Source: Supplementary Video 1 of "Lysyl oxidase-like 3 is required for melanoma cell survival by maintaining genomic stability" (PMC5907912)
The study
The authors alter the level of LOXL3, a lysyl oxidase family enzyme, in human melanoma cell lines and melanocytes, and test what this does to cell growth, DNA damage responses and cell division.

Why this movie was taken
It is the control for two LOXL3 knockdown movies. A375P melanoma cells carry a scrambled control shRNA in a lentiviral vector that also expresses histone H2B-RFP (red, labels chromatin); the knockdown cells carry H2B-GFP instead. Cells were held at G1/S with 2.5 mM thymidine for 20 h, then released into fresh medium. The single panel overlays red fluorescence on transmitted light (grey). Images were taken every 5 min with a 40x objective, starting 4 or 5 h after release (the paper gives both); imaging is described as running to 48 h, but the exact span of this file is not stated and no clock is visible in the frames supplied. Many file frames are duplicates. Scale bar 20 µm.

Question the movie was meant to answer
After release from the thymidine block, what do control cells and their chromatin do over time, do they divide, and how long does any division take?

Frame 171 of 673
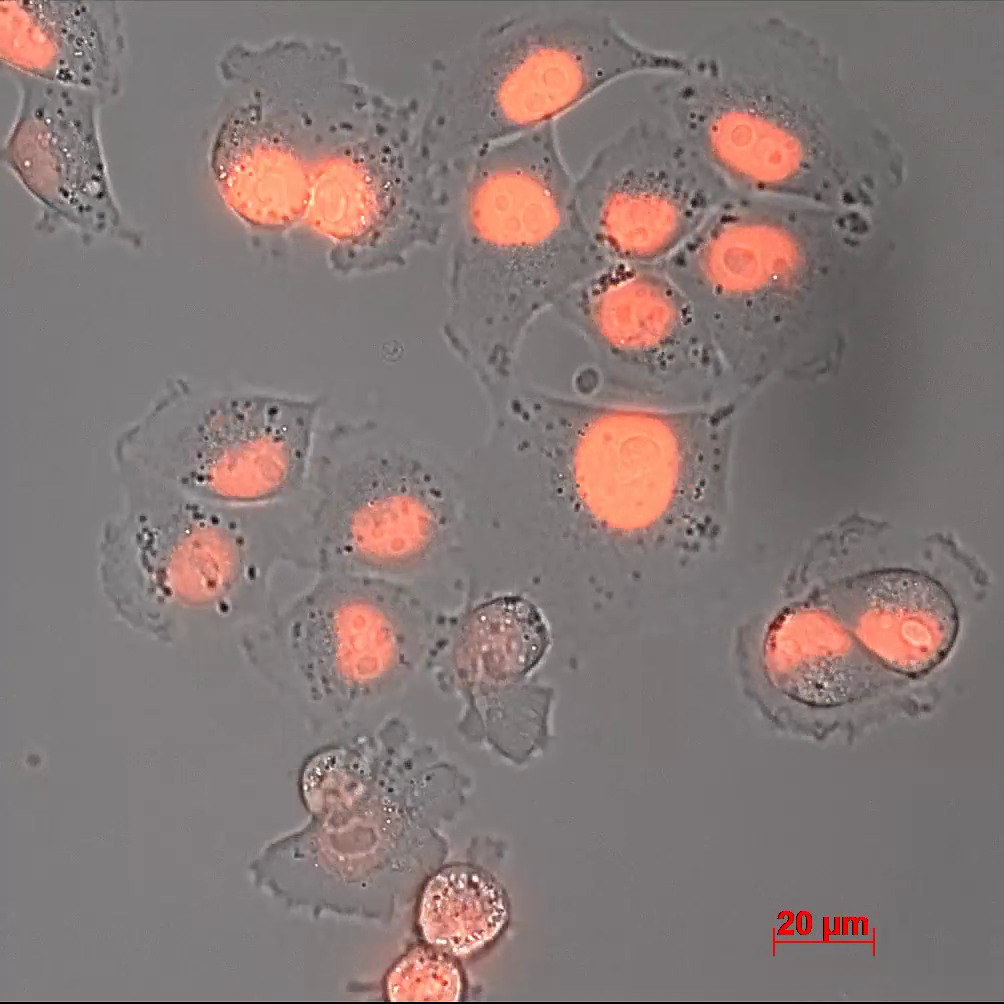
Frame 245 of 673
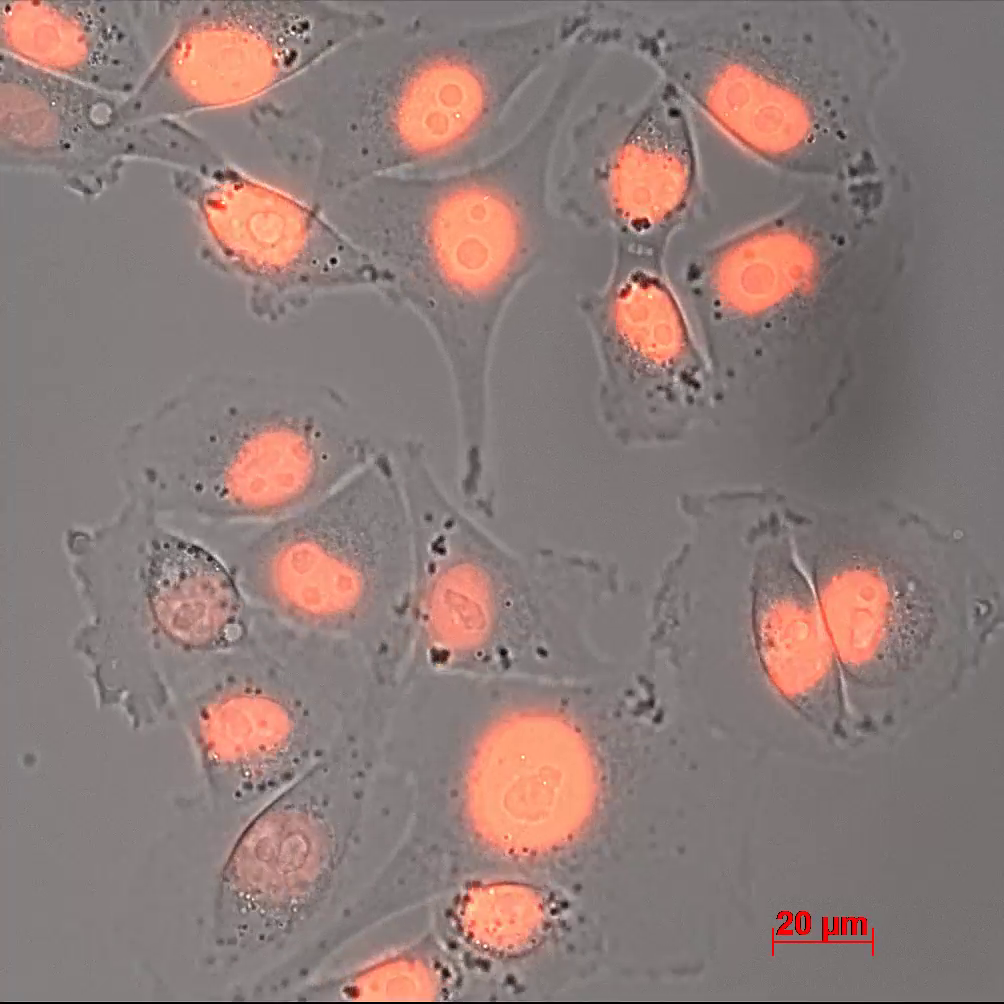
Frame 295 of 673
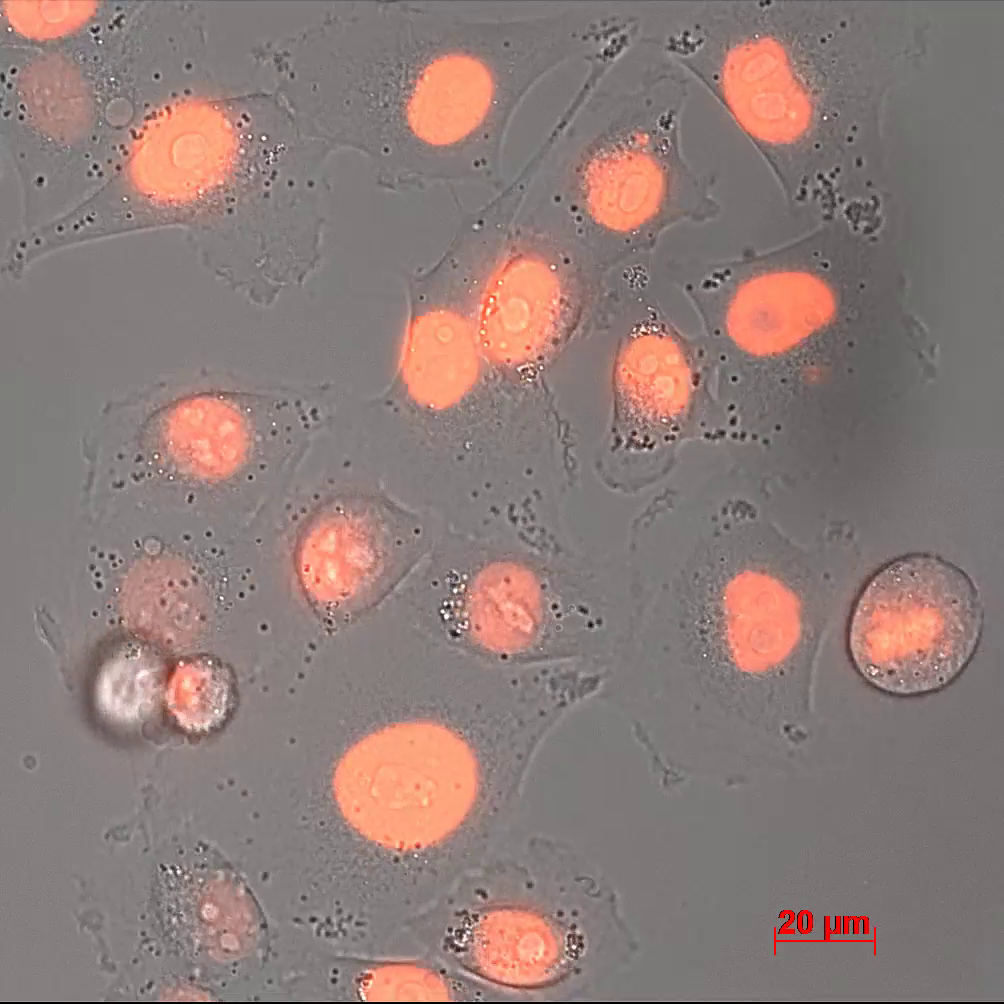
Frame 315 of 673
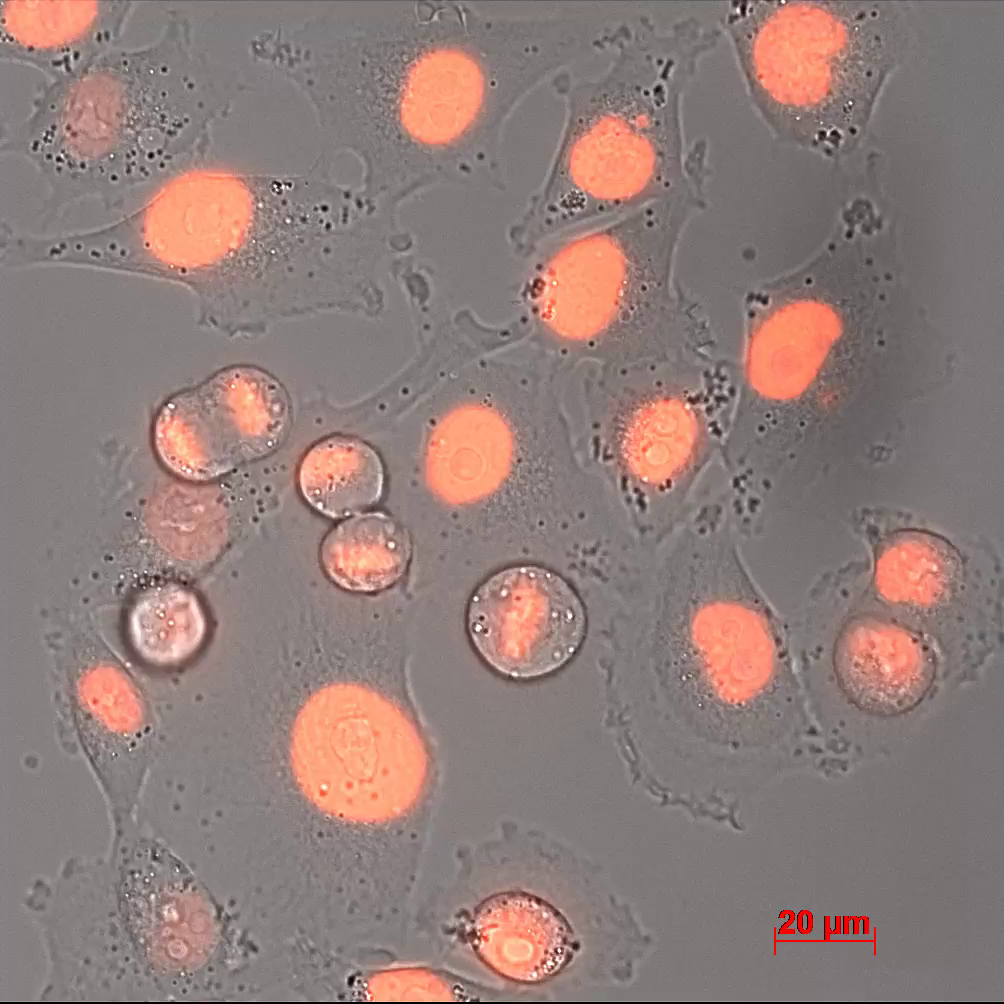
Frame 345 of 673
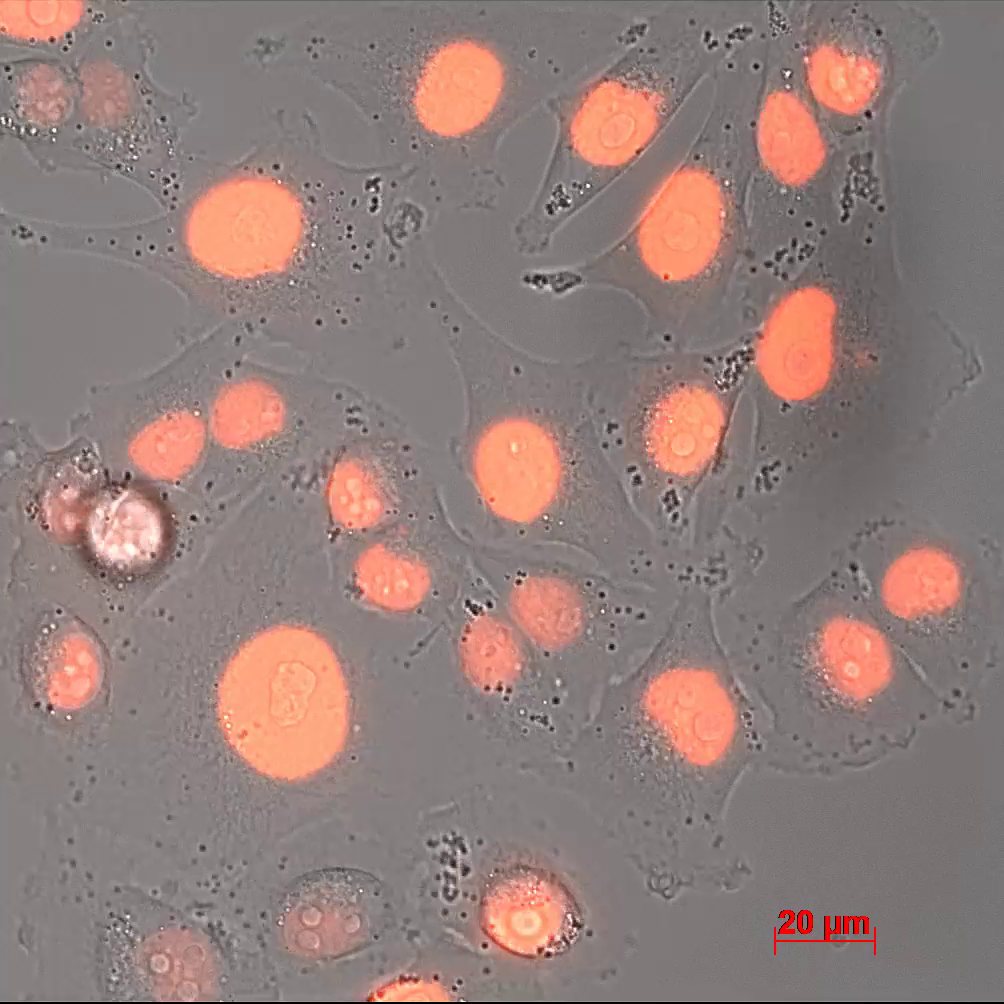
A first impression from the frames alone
Most strongly H2B-RFP-labelled lineages divide once after release and then stop, while dimmer lineages keep cycling. Followed across the sheets, both daughters of the top cell (born about 93; later the large-nucleated upper-right cell and the bright uppermost cell) and both daughters of the cluster cell (born about 123; later the migrating bright central cell and its overlapping partner) are never seen to divide again by 671, roughly 550 to 575 file frames. The bottom cell (born about 165) and the daughters of the brightest cell also leave the field undivided. Medium or pale lineages divide again within about 190 to 280 file frames, several of them twice. The population therefore looks split into cyclers and non-cyclers, with sisters sharing the same fate, rather than simply losing synchrony. Established knowledge: replication stress in a mother can be passed to daughters as a p53/p21-dependent G1 arrest, and A375 cells are generally reported as p53 wild type. Inference: arrest inherited from thymidine stress, toxicity of a high vector or H2B-RFP load, or light damage. If arrest follows vector dose, the control for the knockdown movies is not neutral. One bright upper-right cell did divide at about 321, so the link to brightness is not absolute, and brightness may partly follow from arrest because H2B-RFP can accumulate.

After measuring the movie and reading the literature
Brightest-labelled control melanoma cells stop dividing after one division
In one control movie, none of 8 daughters from the four families with the most red chromatin label divided again while in view (15-40 h), against 9 of 10 daughters from five dimmer families; the cause is untested, and the brightness link is only moderately strong.

No test of cause could be made from this movie: it has no untransduced cells, no arm without thymidine or with less light, and no marker of p21, DNA damage or DNA content. What follows is an association in 9 lineages of one control movie.

After repeated frames were removed, 280 images remained. I tracked nuclei and checked identities on labelled sheets and close-ups. At the stated 5 min, cells would re-divide after 7-10 h; at 10 min, after 13-19 h, which agrees with the paper's figure labels and flow cytometry. Hours here assume 10 min.

Seen: none of 8 daughters of the four brightest mothers divided again in view. Six were watched 31-40 h, one 21.5 h and one only 15 h. In five dimmer families 9 of 10 daughters divided, eight of them within 19 h. Mean mother brightness before division keeps this order, and it correlates with the fraction divided by 20 h (p 0.003).

Against a strong reading: four mothers lie on a brightness continuum; integrated brightness does not separate the groups; nuclear area predicts as well; and the timing test (p 0.033) passes 0.05 when any of five lineages is dropped. Sisters differed in 2 of 9 pairs. One dim cell divided only after 33 h, so a long pause is not proven arrest. In the second generation 5 of 5 cells of two dim families divided, but 0 of 8 of brighter and medium families did, so stopping is not confined to the brightest; brightness order there is imperfect and not significant. The first reader swapped two undivided cells near frame 287, without effect.

Untested causes: vector or reporter load may stress cells, as reported for label-high transduced blood stem cells. A mother's S-phase damage can stop one or both daughters. Slow lineages may collect more stable label, and nuclei do brighten during long interphases. Light damage scaled by label also fits.

In the shL3#1 movie 5 of 5 dim and 0 of 5 brighter cells were seen to enter a first mitosis; shL3#2 is not clear. In both, brightness also reports knockdown dose.

The paper plots first mitotic entry, not second cycles or fluorescence, in Fig. 6 and Suppl. Fig. 6, and the passages read do not discuss it. The finding is a modest new case of a known kind: reporter level is a possible covariate worth checking with unclipped data and more lineages.

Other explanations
1. Long cycle rather than arrest (a description, compatible with any cause). For: R1 divided at 33 h; 7 of 8 undivided second-generation cells watched only 24-26 h. Against: 6 first-generation cells undivided at 31-40 h. About 0.3 that most would divide later.
2. Light damage scaled by label. For: bright families stop first, medium next, dim continue. Against: no light control; accumulation or density predicts the same. 0.15.
3. Thymidine stress inherited regardless of label. For: both sisters or one can arrest after mother-cell damage (PMC5364389). Against: does not explain the brightness order. 0.1.
4. Chance with a pattern picked by eye. For: 9 lineages, timing p 0.033 rising to 0.09 when one is dropped. Against: 20-h test p 0.003. 0.1.
5. Crowding. For: the field fills. Against: L, D and R1 cells still divide at frames 493-591 beside undivided ones. 0.03.
6. Illumination or display artefact. Against: bright Bt and dim D touch each other. 0.01.
7. Hidden divisions or swaps. Against: one harmless swap, no hidden division found. 0.01.

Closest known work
Nearest opened: PMC5582409. Lentiviral transduction of human blood stem/progenitor cells induces p53/p21 and delays proliferation, more in GFP-high cells; p21 is higher in BFP-high cells. Same: label-high transduced cells proliferate less. Differs: primary blood cells, high MOI, shortly after transduction, flow cytometry.
PMC5364389 (opened): mother S-phase damage raises p21; in 16% of mitoses both sisters arrest, in 14% one. Same: mostly shared sister fate. Differs: unstressed RPE1, no reporter-load link.
Left as new: only the lineage-level association in one melanoma control movie after thymidine. 
Listed but not opened: PMC10359942, PMC5962532, PMC10509460, PMC6838936, PMC3404087. Searches covered titles and abstracts only.

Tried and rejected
Five-minute time base (rejected). Raw red and chroma as brightness (clipped; replaced by G-B). Glow ring around nuclei (noisy; not used). Integrated mother G-B as a clean separator (fails: U above Bt). Brightness as better than nuclear size (not shown; area predicts equally well). Graded slowing with brightness (rejected). Perfect sister concordance (rejected, 2 of 9 pairs differ). Second generation as independent support (not significant, p 0.11-0.13, and same lineages).

